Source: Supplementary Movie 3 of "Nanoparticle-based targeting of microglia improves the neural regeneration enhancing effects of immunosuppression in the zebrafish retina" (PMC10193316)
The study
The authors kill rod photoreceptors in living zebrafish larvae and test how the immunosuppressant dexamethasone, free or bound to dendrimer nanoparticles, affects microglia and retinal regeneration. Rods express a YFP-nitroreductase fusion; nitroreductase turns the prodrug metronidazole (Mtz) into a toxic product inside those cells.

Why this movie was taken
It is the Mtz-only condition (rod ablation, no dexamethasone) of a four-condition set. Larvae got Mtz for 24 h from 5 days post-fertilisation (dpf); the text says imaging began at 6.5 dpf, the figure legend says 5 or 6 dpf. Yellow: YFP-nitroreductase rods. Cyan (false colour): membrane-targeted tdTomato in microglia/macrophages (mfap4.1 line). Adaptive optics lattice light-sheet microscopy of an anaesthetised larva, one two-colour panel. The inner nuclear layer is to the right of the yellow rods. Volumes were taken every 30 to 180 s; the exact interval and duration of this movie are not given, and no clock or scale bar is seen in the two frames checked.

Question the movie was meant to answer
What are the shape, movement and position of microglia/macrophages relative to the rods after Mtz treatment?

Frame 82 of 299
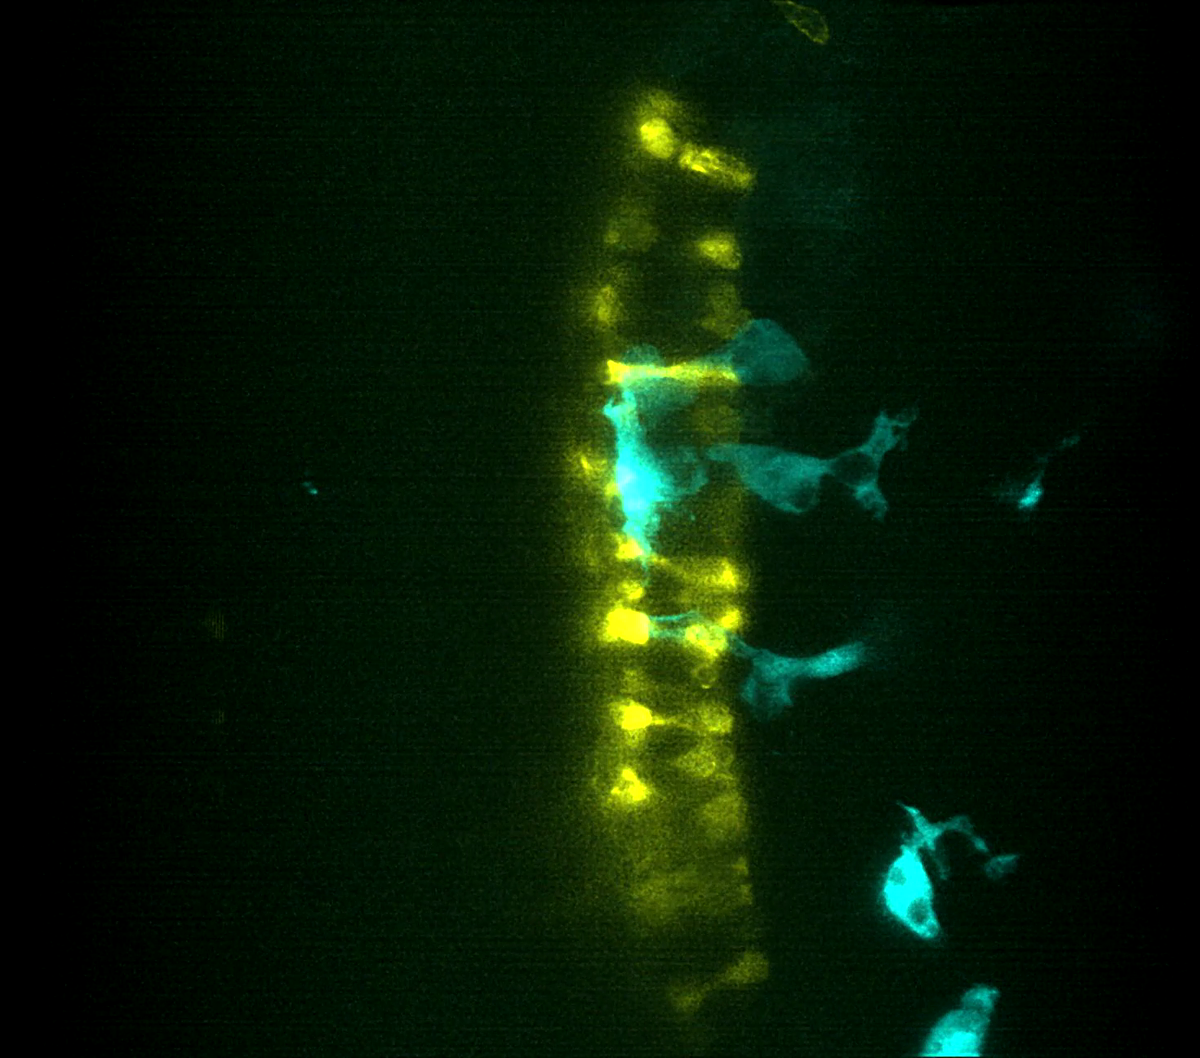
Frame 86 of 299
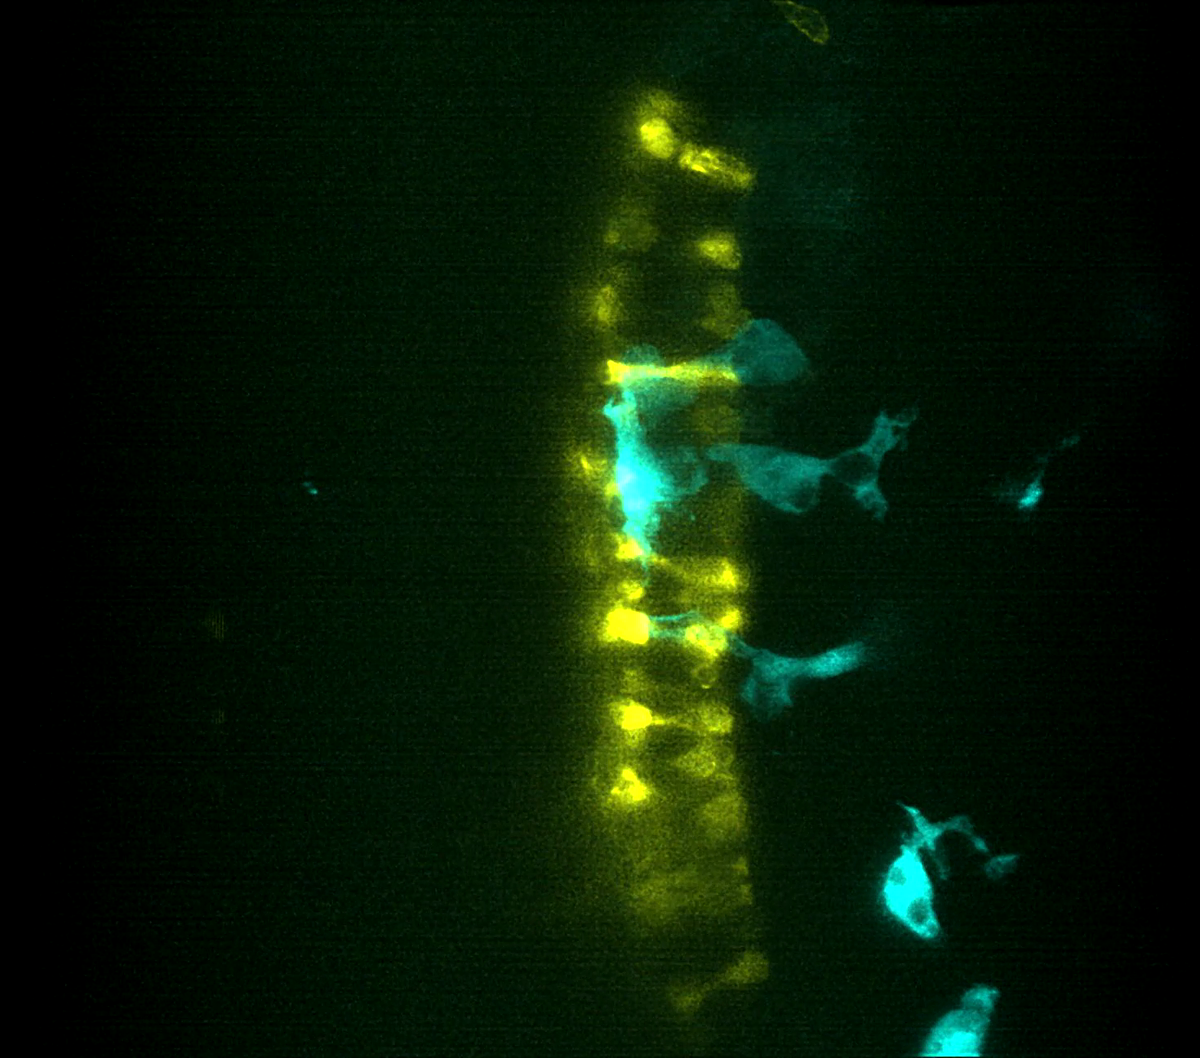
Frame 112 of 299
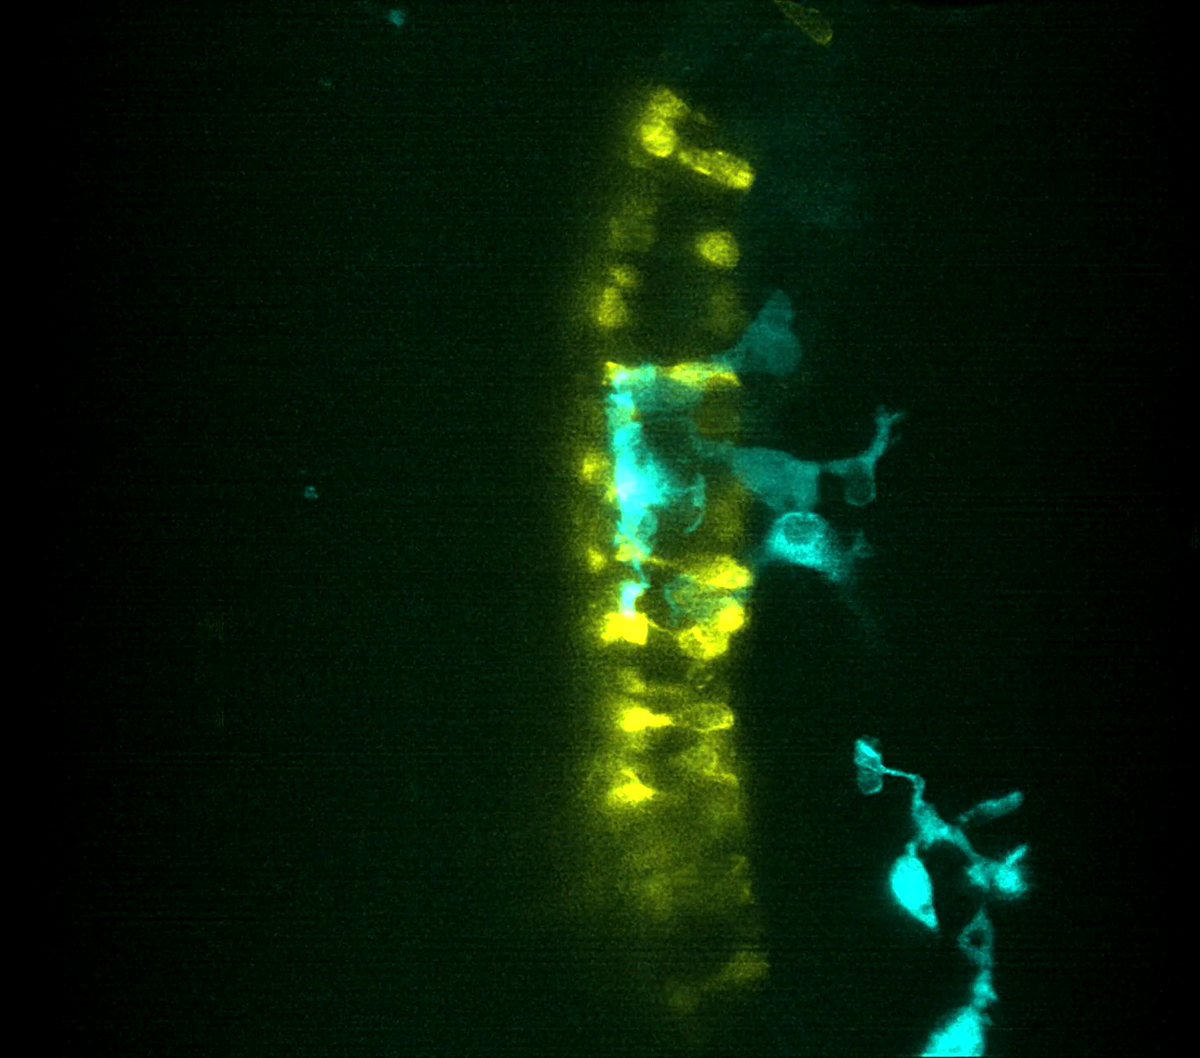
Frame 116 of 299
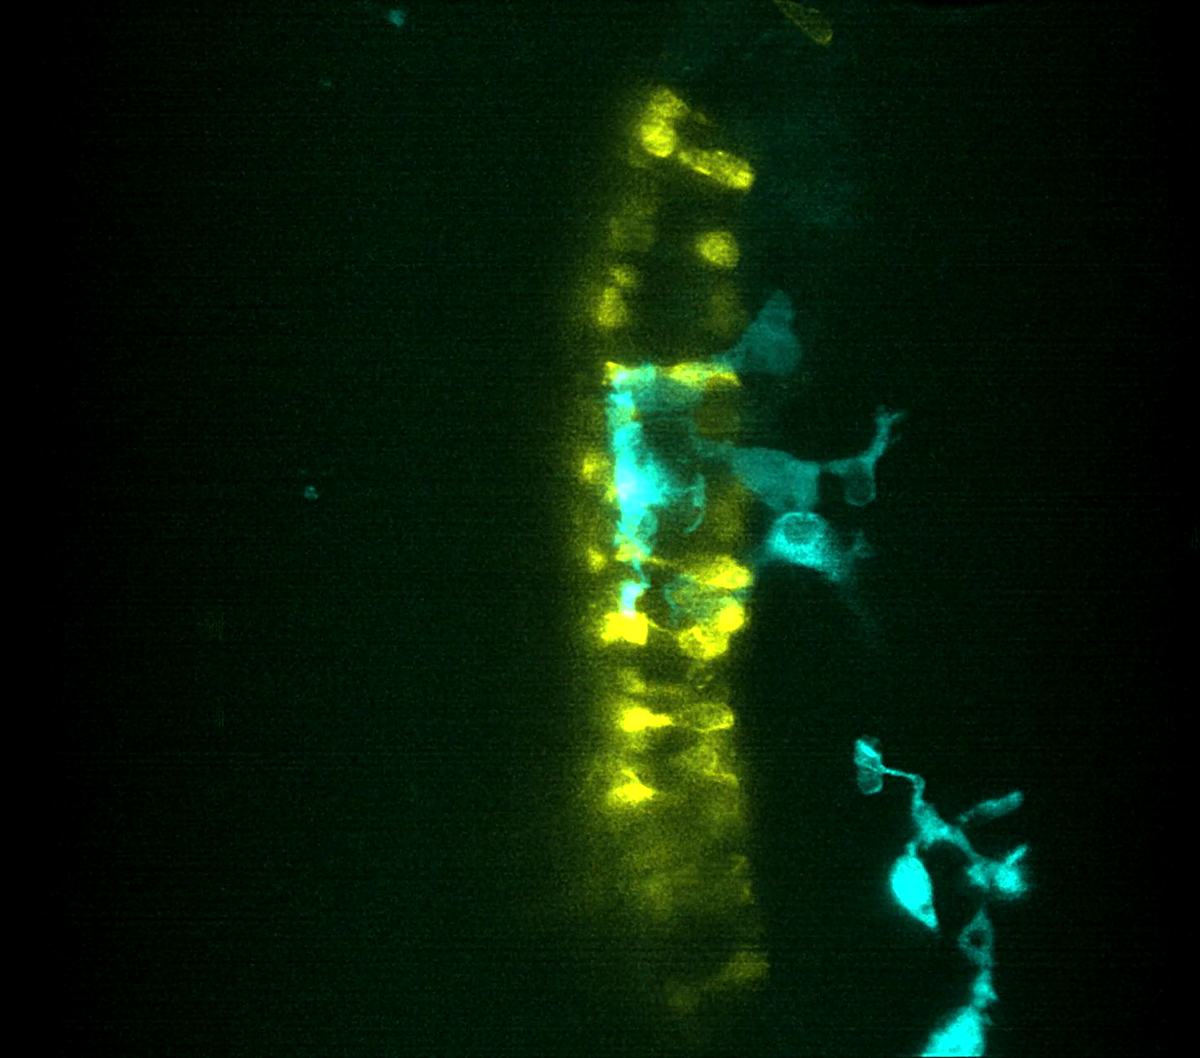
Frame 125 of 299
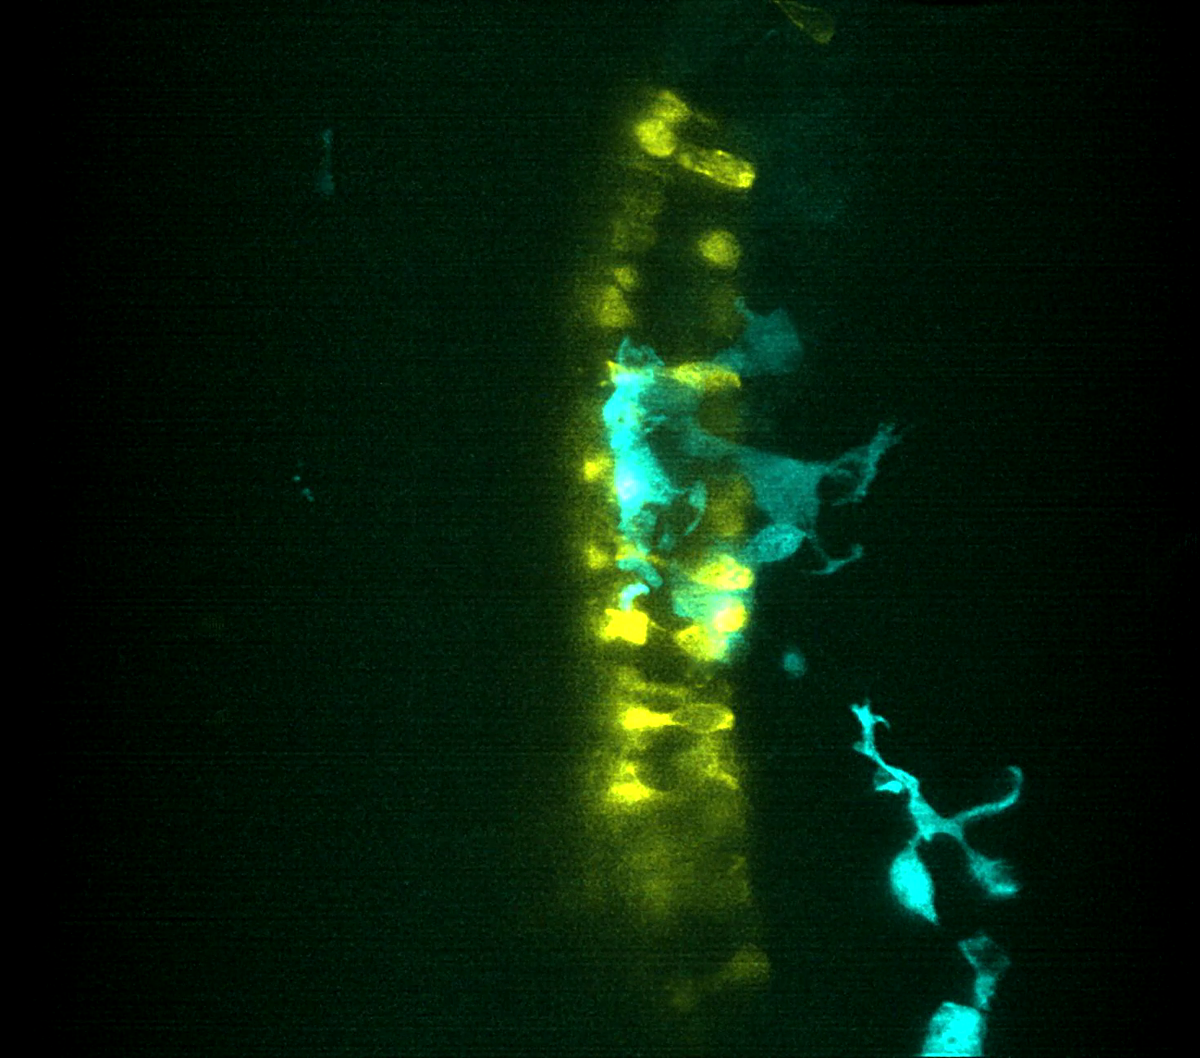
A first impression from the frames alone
Labelled cells return repeatedly to the same few rod somata and release them, while rods farther along get no visible visit. Seen: a forked process threads past these somata (82-86), a thick body overlaps them (94), the body re-angles onto the adjacent soma (103), a dense patch covers them (120-137), and a bright lobed cell lands there again (222-230). By 145 and 239 the cell is off and the somata remain with YFP. No labelled cell visibly settles on the rods in the far half of the field. Inference: the visits look focused rather than random. The somata may display an intermediate 'find-me' or 'eat-me' signal that is tested but stays below the engulfment threshold, or a track left through the tissue may guide re-entry. It is unknown whether one cell or several made the visits. Being close to the established phagocyte group is a simpler explanation.

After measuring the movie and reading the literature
Immune cell repeatedly covers, then leaves, damaged rods
In one fish retina with poisoned rod cells, immune cells were seen covering the same two neighbouring rod cell bodies three times in about 45 minutes and leaving them in place, which resembles the repeated probing of stressed rods already described in mice and happened right beside an existing cluster of immune cells.

What cannot be settled comes first. This is one fish and one flat view. The tests the targeting claim needs - full volumes, following each cell, a death or phosphatidylserine marker, visit statistics over many rods - cannot be run here, and the crude placement null I could run was inconclusive (P from 0.02 to 0.39 depending on assumptions). No second Mtz-only lattice movie exists.

What is seen: the 299 frames are about 70 scans, roughly 72 s each if Fig. 1c's two stills are scans 17 and 22. Of 15 soma positions along the inner rod column, 2 are covered by phagocyte label in three bouts, about scans 22-24, 29-32 and 53-55. One more is covered twice briefly, one once, and 11 have no transient bout, one of them lying under a resident cell that never leaves. The third soma of the reader's trio is only weakly covered in the middle bout. Label rises 5-10 fold and falls back each time. The rods' YFP pattern stays, with no step loss at any bout, though the upper soma dims slowly by about a quarter later on.

The three bouts are about two events. After the first the cell draws back only some 8 um, to the lower inner edge of the resident group, and comes again. It is then lost; about 20 min later a labelled cell emerges from the same edge. Same cell or not is unknown. A large body can vanish between two scans (55 to 56), so cells leave the plane, and overlap need not be contact.

Cause is untested. Coverage falls to nothing within about 30 um below the group, so nearness explains much. It does not explain why none of five positions above the group was covered. Visited rods look no different from unvisited ones in YFP trend. A tissue track is unlikely, since the approach routes differ. Local probing is the safer reading.

Elsewhere: 0 of 4 other movies repeats it at inner somata. Movie 4 has an on/off site at the outer rod edge only; non-ablated Movies 1 and 2 show no track through the inner somata.

The paper boxes the first bout in Fig. 1c and says microglia migrate among dying rods; Fig. 3 and Supplementary Figs 1 and 3 do not show returns. Repeated, abortive engulfment of selected nearby rods is already described in mouse rd10 retina (PMC4568951). What remains is a single in vivo zebrafish case with a whole moving cell.

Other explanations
1) Signal-led targeting (find-me/eat-me, below engulfment threshold), about 15%. For: same 2 somata each time, 0 of 5 above and 0 of 5 below; known PS-exposing living rods are probed in mouse rd10. Against: 2 independent events; no PS, calcium or death marker; unvisited rods also gain YFP (y690-740 box, 56 to 150), so nothing visible marks the targets. The decisive tests (volumes, marker, visit statistics) cannot be run here.
2) Overlap in depth, or visits to rods above/below the plane, about 15%. For: a body of about 7,000 px in scan 55 is almost gone in scan 56; ring outlines as in a thin section. Against: processes outline and wrap the somata in several scans.
3) Track in the tissue guiding re-entry, under 5%. For: same edge used. Against: bout 1 comes from the inner-nuclear-layer side at y about 630-650, bout 3 from y about 570.
4) Duplicated frames, drift, bleed-through: excluded as the cause (drift at most about 8 px; no matched red step).

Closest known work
PMC4568951 (opened; mouse rd10 retinal explants): microglia selectively target a few nearby photoreceptor somata with repeated partial, abortive engulfments, in contact-envelop-release cycles of about 10-15 min, read as repeated assessment before phagocytosis. Same: behaviour, target, time scale and the proposed meaning. Left as new: a living zebrafish after nitroreductase injury, a whole cell moving on and off rather than a process, and one return after about 20 min, in one fish. PMC10820749 (opened; larval zebrafish retina): glial contact, transfer and clearance of PS-positive dying cells in development; differs in outcome. PMC4553390 (keyword read, no matching passage): zebrafish spinal microglia engulf dying neurons. PMC9674339 (abstract only): zebrafish brain microglia engulf one neuron at a time.

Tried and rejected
Frames taken as time points (70 scans, not 299). Drift and bleed-through as causes. Per-pixel re-entry score across movies: failed to separate them (0.47-0.65 in all), so not evidence for or against. Automatic edge of the resident cell: unreliable, not used. Abrupt rod loss after a bout: not found, but a slow fall of about 25% in the upper soma was. Track-memory literature: only fibroblast/cancer tracks. My earlier draft doubted the scan labels of; they are correct. It also called Movie 4 a repeat; it is at the outer rod edge, so I now count 0 of 4.

